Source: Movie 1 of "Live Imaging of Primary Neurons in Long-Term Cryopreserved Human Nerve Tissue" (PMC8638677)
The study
The authors take colonic biopsies from people undergoing screening colonoscopy, dissect out the submucous plexus (a nerve layer with small ganglia of neurons and glia), freeze it under different conditions, and test the tissue after thawing with calcium imaging and staining.

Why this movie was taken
It is part of the functional test of thawed tissue. It shows one colonic submucous ganglion that had been frozen in medium with 8% DMSO and kept in liquid nitrogen. The storage time is unsure: the movie caption says one year, the figure legend says three months. The tissue is loaded with the calcium dye Fluo-4 (grey, brighter when calcium rises). The authors tell neurons from glia by size, round shape and dimmer dye loading. High-K+ solution (75 mM), which depolarises neurons, is applied from a local pipette between about 20 and 30 s, marked "hK" below the clock. Single panel, 20x widefield fluorescence, 2 frames per second, about 1 min. Scale bar 20 µm.

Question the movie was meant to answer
Does calcium in the cells of this thawed ganglion change when high K+ is applied, and if so, in which cells and when?

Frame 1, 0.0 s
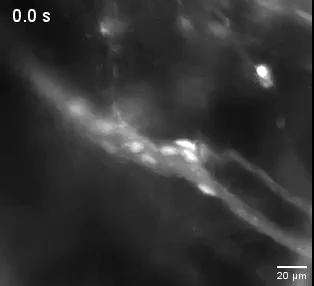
This is a small submucous ganglion from human colon, in which neurons and enteric glia are packed into a nerve strand that continues as fibre bundles and, at one end, splits into two thinner branches. In life, such neurons help control epithelial secretion and local blood flow, while glia support them and sense their transmitters. High K+ will test whether thawed neurons still work as excitable cells: raising external K+ collapses the K+ gradient, depolarises the membrane and should open voltage-gated calcium channels. Enteric glia in other preparations often respond later and indirectly, for example to ATP released by neurons.

The ganglion is now at its pre-stimulus baseline. Its cells hold Fluo-4, which suggests that many kept intact membranes and the esterase activity usually needed to trap the dye. The brightest bodies, elongated and roughly 10 µm long, lie along the strand and are probably glia; neurons should be among the rounder, dimmer profiles, but I cannot assign them confidently here. Brightness at rest mixes dye loading with calcium, so these cells are not necessarily more active. The very bright isolated cell outside the ganglion could be heavily loaded or calcium-overloaded from damage. Only a change over time will show function.

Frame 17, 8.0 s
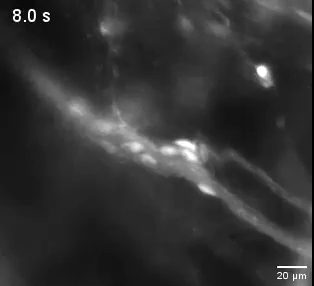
The ganglion stays at rest. Over these 8 s, still well before the high K+, no cell body or fibre bundle shows a Fluo-4 change that stands out from frame-to-frame flicker, so calcium entry and removal appear balanced in the cells we can see. The brightest, probably glial, bodies hold their level and so do the dimmer profiles among them, with no transient in one cell and no wave passing between neighbours.

This quiet does not show that the neurons are unexcitable. Enteric neurons are often silent without input, and a single action potential may raise calcium too little to see in widefield through a thick strand. The steady signal does argue against rapid dye leakage or a fast calcium overload after thawing. The isolated bright cell is also unchanged, which leaves open whether it is heavily loaded or already calcium-saturated. A later rise timed to the K+ pulse would therefore be hard to put down to spontaneous activity.

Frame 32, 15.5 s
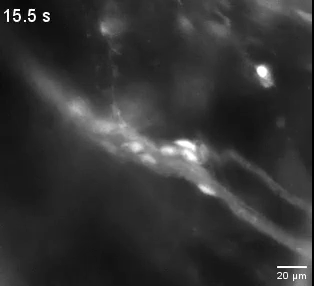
The ganglion is still at rest, about 4.5 s before high K+ is due. No cell body, fibre bundle or branch shows a Fluo-4 rise or fall that lasts. The slightly crisper texture at 15.5 s affects the whole field at once, so it is an image-quality change and not a calcium signal.

The longer baseline now makes slow glial calcium waves or repeated neuronal bursts unlikely over these 15 s, at least of a size that widefield can resolve. The probably glial bodies also show no steady dimming, so dye loss and bleaching are small, and resting calcium is probably being held by ongoing pumping and exchange. The strand itself stays in place, with no sign of contraction in the tissue around it, so each cell can be compared with itself once K+ arrives. Whether the neurons can be excited remains untested.

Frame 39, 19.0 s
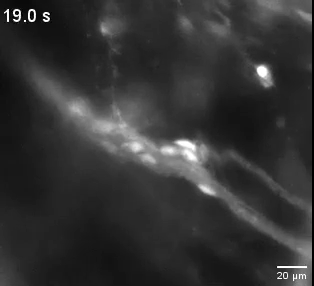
The ganglion is still at rest 1 s before high K+ is due, and no cell changes its Fluo-4 signal from 15.5 to 19.0 s by more than frame-to-frame flicker. The bright, probably glial bodies, the dimmer profiles between them and the fibre bundles all keep their level and position. The "hK" label has not appeared, and nothing suggests that K+ is leaking early from the pipette or that the tissue is being pushed.

This completes a baseline of about 19 s, so a rise soon after 20 s could be tied to the stimulus. Its order should be informative. Direct opening of voltage-gated calcium channels should raise calcium in neurons within about a second of K+ reaching them, whereas a glial response relayed by transmitter would probably lag. The dim, rim-like profile beside the brightest pair is one possible neuron to follow, but its shape alone does not identify it.

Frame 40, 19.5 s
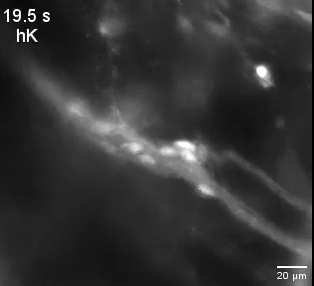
The ganglion has just entered the high-K+ period, but its cells show no convincing calcium response yet. The "hK" label appears at 19.5 s, slightly before the 20 s I had been using. The bright, probably glial bodies, the dimmer profiles and the fibre bundles show no Fluo-4 rise; most dip slightly. With one frame since onset, K+ may not have diffused into the strand far enough to depolarise the neurons, so this does not count against their excitability.

The first visible effect looks mechanical. The strand and its cells shift by about 0.5 µm, and the isolated cell outside shifts by about 0.4 µm, so the whole preparation is being nudged. Flow from the pipette is the probable cause; contraction of attached muscle is possible but less likely so early. Several bodies and the rim-like profile soften in the same frame. Because movement can carry cells in and out of focus, that softening should not be read as falling calcium, and a true response must be followed within each moving cell.

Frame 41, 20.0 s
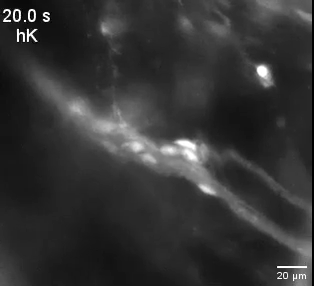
The ganglion still shows no convincing calcium response 0.5 s after the "hK" label appeared. The tissue is still being displaced: the strand and its cell bodies move together by roughly 0.5 to 1 µm, and the probably glial bodies regain sharp edges. The lowest of these bodies, beside the main fibre bundle, looks narrower and slightly brighter, but so do its neighbours as they sharpen. That fits a return towards focus better than calcium entering one cell. It also supports the earlier view that the softening at 19.5 s was not a calcium fall.

The dim, rim-like profile beside the brightest pair, a possible neuron, keeps its weak signal, and the fibre bundles do not brighten. K+ has probably not yet built up enough around the neurons, or their calcium rise is still too small to see. With so little time elapsed, their excitability remains untested.

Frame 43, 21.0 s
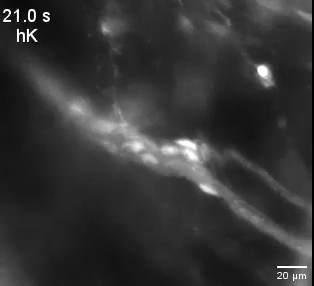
The ganglion begins to respond at 21.0 s, 1.5 s after the "hK" label. Fluo-4 signal is still within about 1% of baseline at 20.5 s, then steps up along the strand: by about 7% in the main fibre bundle, 6% in the out-of-focus end and 3% in the curved band under the brightest pair. Baseline flicker in these parts is below 0.5%, and the tissue moves by only about 0.2 to 0.4 µm over this second, so calcium entry is a better explanation than movement. High K+ has probably reached the axons, depolarised them and opened their voltage-gated calcium channels. The thinner branch has barely changed, perhaps because K+ reaches it slightly later.

The bright, probably glial bodies of the cluster also gain about 2 to 5%, no more than the tissue around them, so this may be fibre light spilling over them. The rim-like possible neuron gains about 4%, which is not yet separable from its surroundings. One frame is too short to show whether the rise will last.

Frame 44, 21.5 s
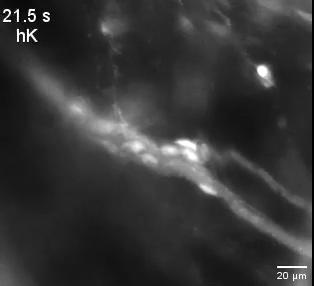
The ganglion's nerve fibres are now clearly raising calcium, 2 s after the "hK" label. Within one frame Fluo-4 roughly doubles its gain, to about 14% above baseline in the main bundle, 13% in the out-of-focus end and 7% in the curved band. The thinner branch joins in, jumping from about 1% to 10%, roughly half a second behind the main bundle. A rise that runs along all the fibres while the tissue hardly moves fits K+ depolarising axons and opening their voltage-gated calcium channels; thin axons can show calcium entry early because of their high surface-to-volume ratio.

The bright, probably glial bodies of the cluster rise by about 5 to 7%, but by no more light than the strand beside them. Light from fibres crossing above or below can make enteric glia seem to respond as fast as neurons [PMC3801083], so I do not count this as a glial response. The rim-like profile gains about 10%, now slightly more than the tissue around it, and is worth following as a responding neuron.

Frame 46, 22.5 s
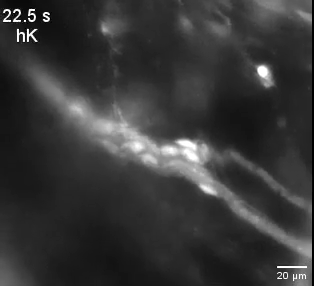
The ganglion's nerve fibres keep loading with calcium, 3 s after the "hK" label. Fluo-4 stands about 23% above baseline in the main bundle, 22% in the out-of-focus end, 17% in the thinner branch and 14% in the curved band under the brightest pair. The strand hardly moves over this second and the haze beside it gains only about 2%, so neither refocusing nor a brighter lamp explains the rise. The likely cause is K+ holding axons depolarised with their voltage-gated calcium channels open, although glial processes wrapped around the axons could add to the signal.

The rim-like profile is now the best candidate for a responding neuronal cell body: it has gained about 19%, and half as much light again as the tissue around it. Its shape and dim loading suit a neuron, but fibres crossing it remain possible. The probably glial bodies in the cluster have gained about 9 to 13%, no more light than the strand next to them, and the brightest pair is too near saturation to report a rise.

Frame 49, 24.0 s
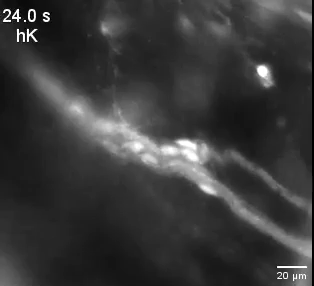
The ganglion's nerve fibres are still gaining calcium 4.5 s after the "hK" label, but more slowly. From 22.5 to 24.0 s the main bundle climbs from about 23 to 27% above baseline, the out-of-focus end from 22 to 28%, the thinner branch from 17 to 23% and the curved band from 14 to 16%. The steep phase lasted only about 2 s. A slowing climb would fit axons held depolarised by K+, as some calcium channels inactivate and pumps and exchangers begin to match the entry.

The rim-like possible neuron has climbed to about 23% and stays ahead of the tissue around it, which strengthens the reading of a cell-body response. The probably glial bodies in the cluster gain light only in step with the strand, so they stand out less from it. No delayed rise in those bodies is separable from the fibre light.

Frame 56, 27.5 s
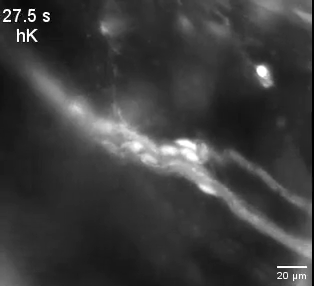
The ganglion's nerve fibres are approaching a plateau 8 s after the "hK" label, with only a slow climb left. From 24.0 to 27.5 s the main bundle rises from about 27 to 31% above baseline, the out-of-focus end from 28 to 33%, the thinner branch from 23 to 27% and the curved band from 16 to 18%. The axons are probably still depolarised, with residual channel opening only slightly exceeding pumping and buffering. Total light from the strand and its surroundings has risen too, which refocusing alone would not do, since defocus mainly redistributes light.

The rim-like possible neuron has levelled off near 25% above baseline, still ahead of its surroundings, as a directly depolarised cell body should. The probably glial bodies in the cluster follow the fibre light without a separate rise or a wave, and the brightest cells could hide one because they are close to saturation. The tissue drifts by less than about 0.5 µm.

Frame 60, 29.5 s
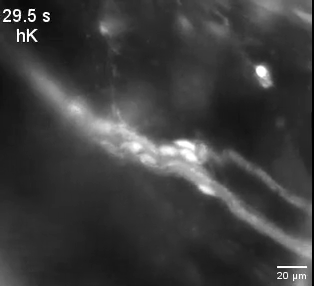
The ganglion's nerve fibres hold near their highest calcium 10 s after the "hK" label, about 31% above baseline in the main bundle, 34% in the out-of-focus end, 28% in the thinner branch and 18% in the curved band. If this is axonal calcium entry, slowly inactivating channels, such as the L-type known in other neurons, may be sustaining it against removal. At 29.5 s the whole preparation jumps by about 0.4 µm and diffuse light at the far edge of the field drops sharply, probably because the pipette flow is changing. The fibres do not drop with it, so their signal does not simply follow the flow.

The rim-like possible neuron stays more than 20% above baseline, dipping slightly with the jump, and remains the best candidate for a responding cell body. Two other bodies are beginning to behave differently. The bright, probably glial body nearest the out-of-focus end is pulling ahead of the fibres around it, and the body outside the ganglion, at the end of the beaded process, has started to brighten by several per cent. These could be delayed responses, but they are still small.

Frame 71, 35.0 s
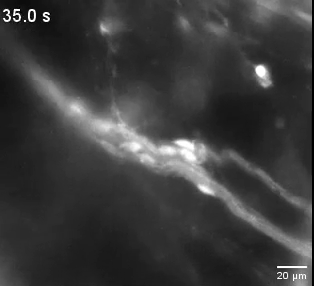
The ganglion's nerve fibres reach their calcium peak just as high K+ ends and then begin to recover. The label is gone at 30.0 s. The main bundle and the out-of-focus end peak at about 33 and 36% above baseline around 30.5 s, and the thinner branch at about 30% around 31.5 s; by 35.0 s they are at 29, 31 and 29%. The curved band falls from 20 to 17%. Washout from a thick strand takes time, so K+ is probably leaving the axons only now, letting them repolarise and close their calcium channels while pumps and exchangers remove what entered. The rim-like possible neuron also eases.

Two bodies do the opposite. The bright, probably glial body nearest the out-of-focus end keeps its raised signal while the tissue around it dims, and the body outside the ganglion, joined to it by the beaded process, climbs to about 12% above baseline. The extra light comes from the bodies themselves and they do not become broader or much narrower, so focus explains it poorly. A delayed, transmitter-relayed response is possible: cultured enteric glia respond to high K+ only later and indirectly [PMC3801083]. Neither cell is identified, however.

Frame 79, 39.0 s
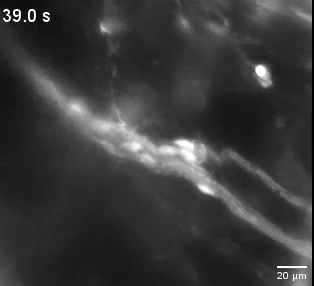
The ganglion's nerve fibres are recovering steadily, 9 s after high K+ ended. From 35.0 to 39.0 s the out-of-focus end falls from about 31 to 25% above baseline, the main bundle from 29 to 23%, the thinner branch from 29 to 25% and the curved band from 17 to 14%. A smooth decline in several parts of the strand, following the removal of K+, fits axons repolarising, their voltage-gated channels closing, and pumps and exchangers gaining on the remaining calcium. The rim-like possible neuron falls with them, from about 21 to 18%.

The bright, probably glial bodies of the cluster lose light along with the fibres, which again suggests that most of their rise was fibre light. The bright body nearest the out-of-focus end stays near 20% while its surroundings dim, so it now stands out most clearly. The body outside the ganglion stays about 11 to 12% above baseline. Both are near the top of a slower time course than that of the fibres, as a relayed glial response would be, though nothing here shows which cell type they are.

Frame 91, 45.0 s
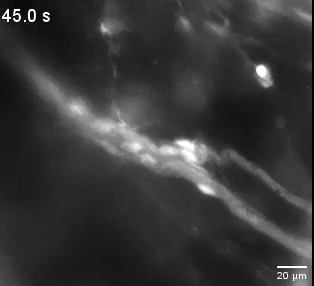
The ganglion's nerve fibres continue to recover, 15 s after high K+ ended. From 39.0 to 45.0 s the out-of-focus end falls from about 25 to 19% above baseline, the main bundle from 23 to 17%, and the thinner branch from 25 to 19%. The curved band slows, from 14 to 13%. The slightly finer texture at 45.0 s affects the whole field, but most of the fall came before it, so calcium is probably still leaving the axons through pumps and exchangers. The slow pace could reflect lingering K+, a heavy calcium load or weakened clearance after thawing.

The rim-like possible neuron eases to about 16% above baseline, in line with a direct response that is recovering. The bright body nearest the out-of-focus end now begins to fall, from about 20 to 16%, and the body outside the ganglion slips to about 10%. Their slower rise and later fall keep a delayed response possible. No new cell joins in, and the general recovery argues against gross calcium overload after the K+ challenge.

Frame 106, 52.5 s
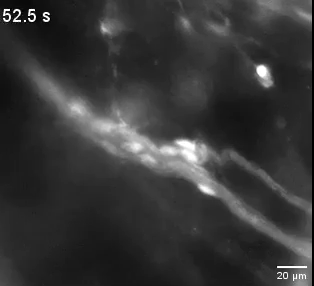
The ganglion's nerve fibres recover more slowly now, 22.5 s after high K+ ended. From 45.0 to 52.5 s the out-of-focus end falls from about 19 to 16% above baseline, the main bundle from 17 to 15% and the thinner branch from 19 to 17%, while the curved band stays near 13%. Pumps and exchangers are probably clearing the last of the easily removed calcium, and the flattening suggests that part of the rise will persist on this time scale. Fine streaks in the curved band are softer than before, so a small focus change could contribute to its level there.

The rim-like profile has a rounder outline from about 49 s and stays about 17% above baseline. That shape suits a dimly loaded neuronal cell body, and its rise during K+ makes it the most likely neuron to have responded. The bright body nearest the out-of-focus end falls from about 16 to 13%, and the body outside the ganglion from about 10 to 7%, so the later signals in these two are also fading.

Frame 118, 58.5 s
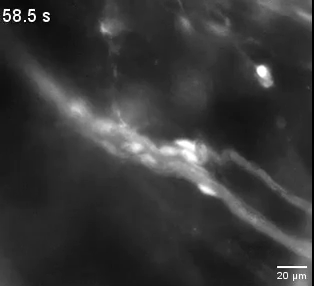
The ganglion is almost steady 28.5 s after high K+ ended, with its fibres still above their resting level. From 52.5 to 58.5 s the out-of-focus end and the main bundle lose only about another 1%, ending near 15 and 14% above baseline; the thinner branch stays near 17% and the curved band near 13%. The baseline drifted by only about half a per cent over 19 s and the strand is back close to its starting position, so this residue is unlikely to be drift. The axons have probably not cleared all the calcium that entered, although a change in focus could add a little.

The rim-like profile ends about 15% above baseline. The bright body nearest the out-of-focus end and the body outside the ganglion end near 12 and 6%, still easing down.

Overall, high K+ raised calcium along the fibres from 1.5 s after its onset, with a plateau during the pulse and a slow, incomplete recovery. The rim-like profile probably responded as a neuron. Two bodies rose later and may be glia, but only staining of the same cells would identify them.

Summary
This submucous ganglion contains neurons and glia in a nerve strand with branching fibre bundles. High K+ should depolarise neurons and open voltage-gated calcium channels; pumps and exchangers should later remove the calcium. From 0.0 to 19.0 s the ganglion rested, with no transients or waves. At 19.5 s the "hK" label appeared and the whole preparation was nudged by about 0.5 µm, probably by pipette flow. Calcium began to rise along the strand at 21.0 s, climbed steeply for about 2 s and then slowly to a peak at 30 to 32 s: about 33% above baseline in the main bundle, 36% in the out-of-focus end, 30% in the thinner branch and 20% in the curved band. The label was gone at 30.0 s, and the fibres then recovered smoothly but incompletely, to about 13 to 17% above baseline at 58.5 s. A rim-like, dimly loaded profile rose and fell with the fibres. Two bodies rose later and stayed high longer. These percentages are of displayed brightness and are not calcium concentrations.

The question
Yes: calcium rises with high K+, first and most clearly in the nerve fibres, 1.5 s after K+ begins. The rise lies far above the resting flicker of less than 0.5%, and total light from the strand and its surroundings increases and then falls, which refocusing alone would not do. Another thawed ganglion from the study also brightens during its pulse and recovers, so the response is not peculiar to this one. Glial processes could add to the fibre signal. The rim-like profile gained about 25%, more than the tissue around it, and is the best candidate for a responding neuronal cell body, although crossing fibres are not excluded. Most bright, probably glial bodies gained no more light than the strand beside them. Fibre light can make enteric glia appear to respond quickly [PMC3801083], so no direct glial response is shown. The brightest pair and the isolated cell are saturated and cannot answer.

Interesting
First, the fibres recovered only partly: 28.5 s after K+ ended they kept about 40 to 65% of their peak rise, whereas the other ganglion came close to its baseline. Axons here may clear calcium slowly after thawing, or K+ may linger in the strand. I am confident of the residue but unsure of its cause. Ratiometric imaging of fresh and thawed ganglia with fast washout would help; cadmium, a calcium-channel blocker, would test whether channel entry caused the rise.

Second, two bodies had a slower time course. The bright body nearest the out-of-focus end kept gaining on its surroundings until about 39 s, and the body outside the ganglion began to brighten late in the pulse, reaching about 12% at 35 s. A relayed glial response is possible, since enteric glia studied in culture respond to high K+ with a delay that depends on purinergic signalling [PMC3801083]; late K+ arrival or a focus change is the alternative. Confidence is low to moderate. Blocking purinergic receptors, and later staining for HuC/D and S100β, would separate these.

Third, a thin, beaded process joins the strand to that body outside it. It could be a varicose axon supplying the structure, or a neurite beaded by freezing damage. The process itself brightened by only about 8%, little more than the haze, so it gives no clear response of its own. Neuronal and synaptic-vesicle staining in fresh and thawed tissue would distinguish the two.

